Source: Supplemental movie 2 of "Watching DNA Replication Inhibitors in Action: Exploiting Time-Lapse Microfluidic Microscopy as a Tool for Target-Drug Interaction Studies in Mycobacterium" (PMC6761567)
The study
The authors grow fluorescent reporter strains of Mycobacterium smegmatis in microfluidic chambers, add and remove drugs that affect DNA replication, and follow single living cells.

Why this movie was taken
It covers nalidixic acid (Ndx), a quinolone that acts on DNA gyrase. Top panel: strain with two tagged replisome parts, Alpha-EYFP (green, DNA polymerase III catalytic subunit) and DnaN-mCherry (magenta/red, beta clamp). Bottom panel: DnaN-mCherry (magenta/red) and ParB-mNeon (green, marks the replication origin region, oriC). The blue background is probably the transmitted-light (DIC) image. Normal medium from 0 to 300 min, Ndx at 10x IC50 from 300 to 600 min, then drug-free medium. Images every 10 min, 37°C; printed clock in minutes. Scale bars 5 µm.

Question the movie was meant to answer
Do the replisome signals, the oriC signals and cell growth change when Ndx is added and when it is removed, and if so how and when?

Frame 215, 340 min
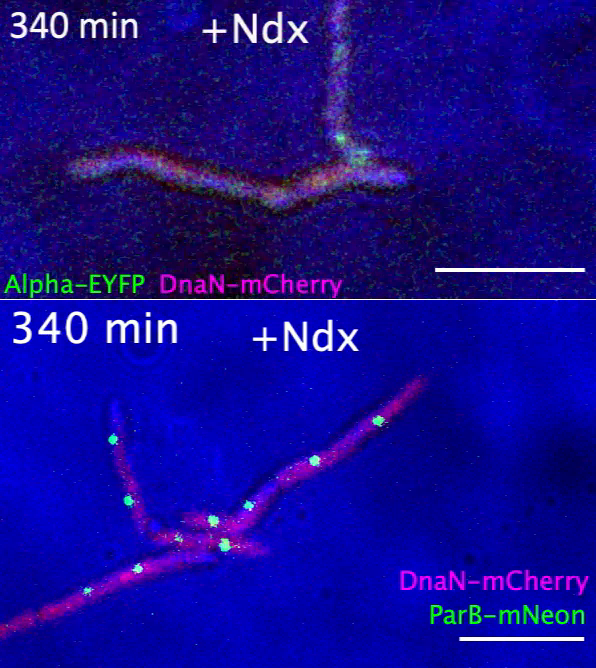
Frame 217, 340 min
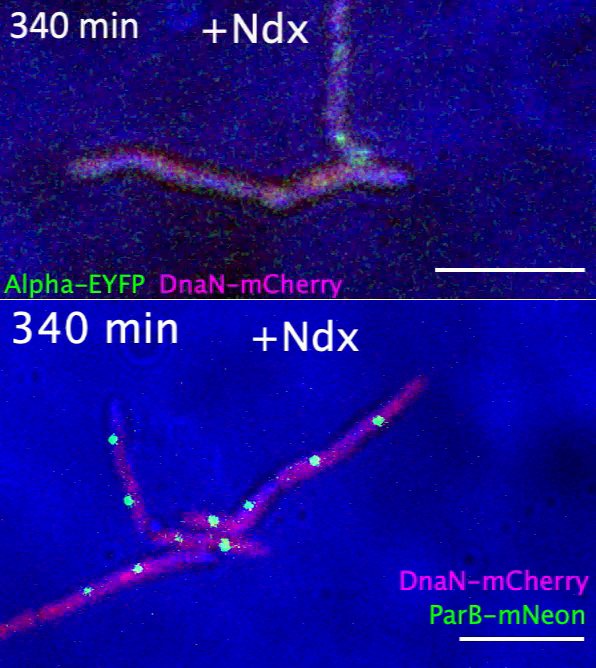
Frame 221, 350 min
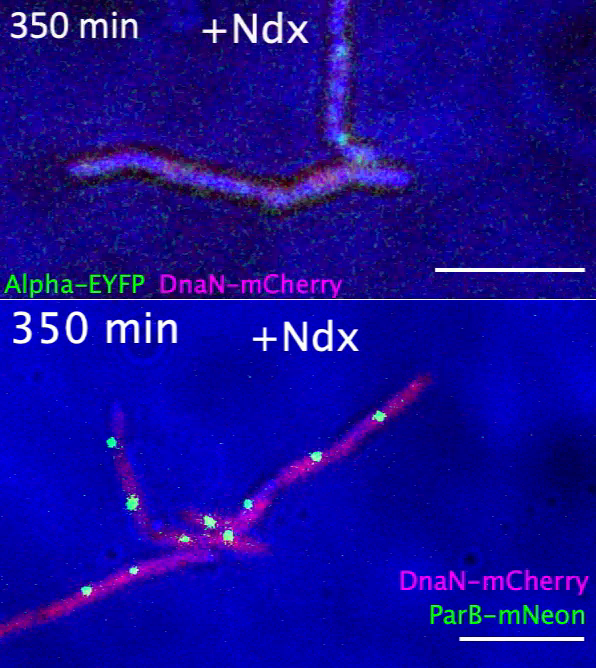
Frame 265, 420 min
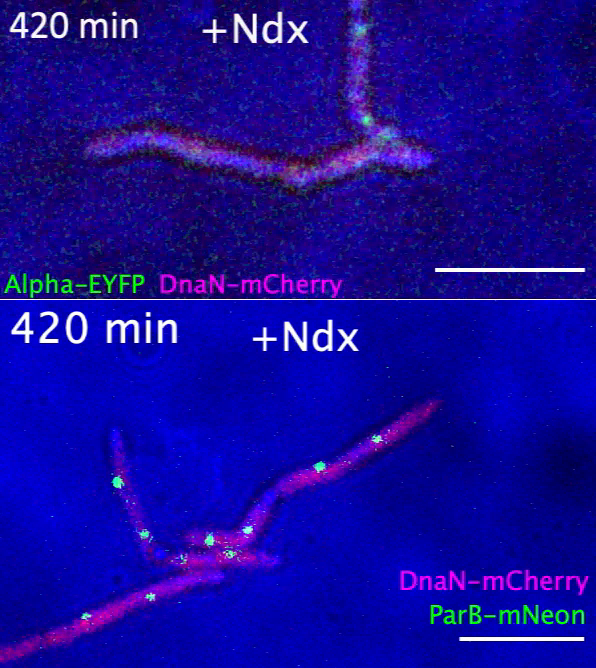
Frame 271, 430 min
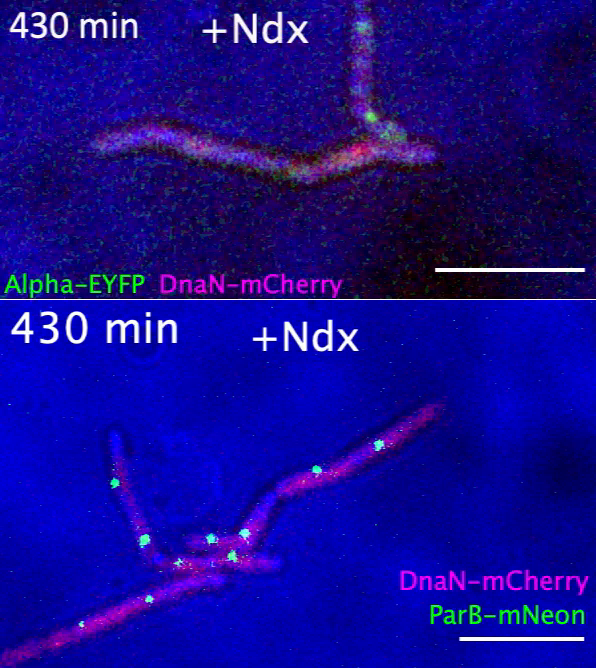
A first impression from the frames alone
After washout, replisomes last a full round although the interrupted ones were already partly through theirs. The two foci lost in drug had loaded by about 250 min, so they were roughly 50-70 min into a 130-140 min round. If forks had resumed where they stopped at normal speed, they would have needed about 60-90 min. Instead both reappear at 620 min and leave together at 770-780 min, about 150 min later. This near-full lifetime suggests that the old forks were abandoned and replication restarted from oriC, or that restarted forks ran at about half speed. Reassembly at the old positions does not separate these options.

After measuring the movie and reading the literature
Interrupted DNA copying finishes late after drug removal
After nalidixic acid is washed out, two interrupted DNA-copying sites in one cell stay for 150-160 minutes instead of an expected 80-100, while three nucleoids of another strain show no lasting extra origin spot, which fits late completion of the old round better than a new start.

The deciding test, an origin or terminus tag in the target cell, cannot be run on these movies, so the cause stays inferred.

What is seen is clear. In the lower Alpha/DnaN cell, 2 of 2 replisome foci appear at 250 min, vanish by 320 under nalidixic acid, return at 620 and leave at 770 and 780. That is 150-160 min, against 130-140 min for this cell's previous round and a published 149 +/- 9 min. About 80-100 min should have been left at normal speed.

The reader proposed either a fresh start from the origin or slower old forks. The ParB strain speaks against the first. Before drug its origin spots double within 10-20 min of replisome appearance. After washout, 3 of 3 in-view nucleoids with a returned replisome show no lasting third spot, though the last 80 min are less readable. Fig. 3B agrees. Cohesion of new origins in compact nucleoids, and differences between strains, keep the alternative open.

Timing gives a second, weaker test. Two ParB nucleoids with an estimated 30 and 40-50 min left held their returned foci for 60-70 and 70-80 min. These are shorter than a full 119-min round, but longer than the remainder. Together with the two target sites, 4 of 4 completed lifetimes with a known start run about 1.7-2.3 times the expected remainder, and those further along finished sooner. That is what slow or delayed resumption predicts. Growth at 620-770 min was about one sixth of the pre-drug rate, which fits slow recovery. Fork speed was not measured.

Several results go against a simple rule. One nucleoid with about 30 min left kept its focus at least 270 min, one never regained a focus, one left the frame, and a HupB-strain focus lasted about 30 min. The reader's title, that resumed replisomes last a full round, therefore holds for 2 of the 4 completed, age-known cases, both in one cell sharing one history. No repeat was found in 2 other movies opened.

The source paper plots this cell in Fig. 3A and concludes that replication restarts where it stopped in about 70% of cells. Fig. 5 adds nucleoid compaction but no focus timing. The nearest other work reports prolonged replication in this species under a different topoisomerase inhibitor. What is left is a small comparison the paper does not make in the passages read: completing an interrupted round took longer than the work left would suggest. Many cells of known age would be needed to establish it.

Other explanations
1. Fresh full round from oriC. For: 150-160 min equals the strain's C of 149 +/- 9. Against: no lasting ParB doubling in 3 of 3 nucleoids of the sister strain; 2 of 2 completed ParB lifetimes (60-80 min) are well under its C of 119; about 70% of cells reassemble at the old site. Sister-origin cohesion in compacted nucleoids remains possible, and the target cell itself has no origin tag. About 15%.
2. Clamps at repair sites or left on DNA. For: the bright focus of >=270 min in the right ParB nucleoid; the paper raises this for novobiocin washout. Against in the target cell: Alpha-EYFP returns intermittently at both sites (peaks 103 and 128, but many steps near background), and both sites end one step apart. About 17%.
3. Focus, bleaching or clock artefact. Against: abrupt two-fold on/off at both sites, complete clock, upper cell still bright afterwards. About 3%.

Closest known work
PMC6761567 (source, opened): plots this cell and concludes same-site restart. Left as new: only the comparison of post-washout lifetime with the work left. PMC8069432 (opened at passages): M. smegmatis DnaN movies, another topoisomerase inhibitor, C period prolonged and more so the nearer initiation was to drug addition; differs because replisomes stay assembled. PMC4737137 (opened at passages): E. coli forks blocked by protein can restart within about 10 min of release; differs in organism, block and no timing of the rest of the round. PMC4129139 and PMC10175261 (PriA restart): search openings only.

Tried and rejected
My earlier draft said lifetime is unrelated to the work left; dropped, since the 4 completed cases with known starts do not show that. Whole-panel peak counts were spoiled by text and diffuse signal, so regions were measured separately. Pre-drug automatic cell extents failed because cells touch; tips read by hand. Extents at 650/690, 720 and 730 were noisy; 690, 720 and 730 were left out of the fit. The right-site Alpha trace in drug includes a neighbouring green spot and was not used. The upper Alpha cell's focus is intermittent and near the frame edge, so it gives no lifetime.

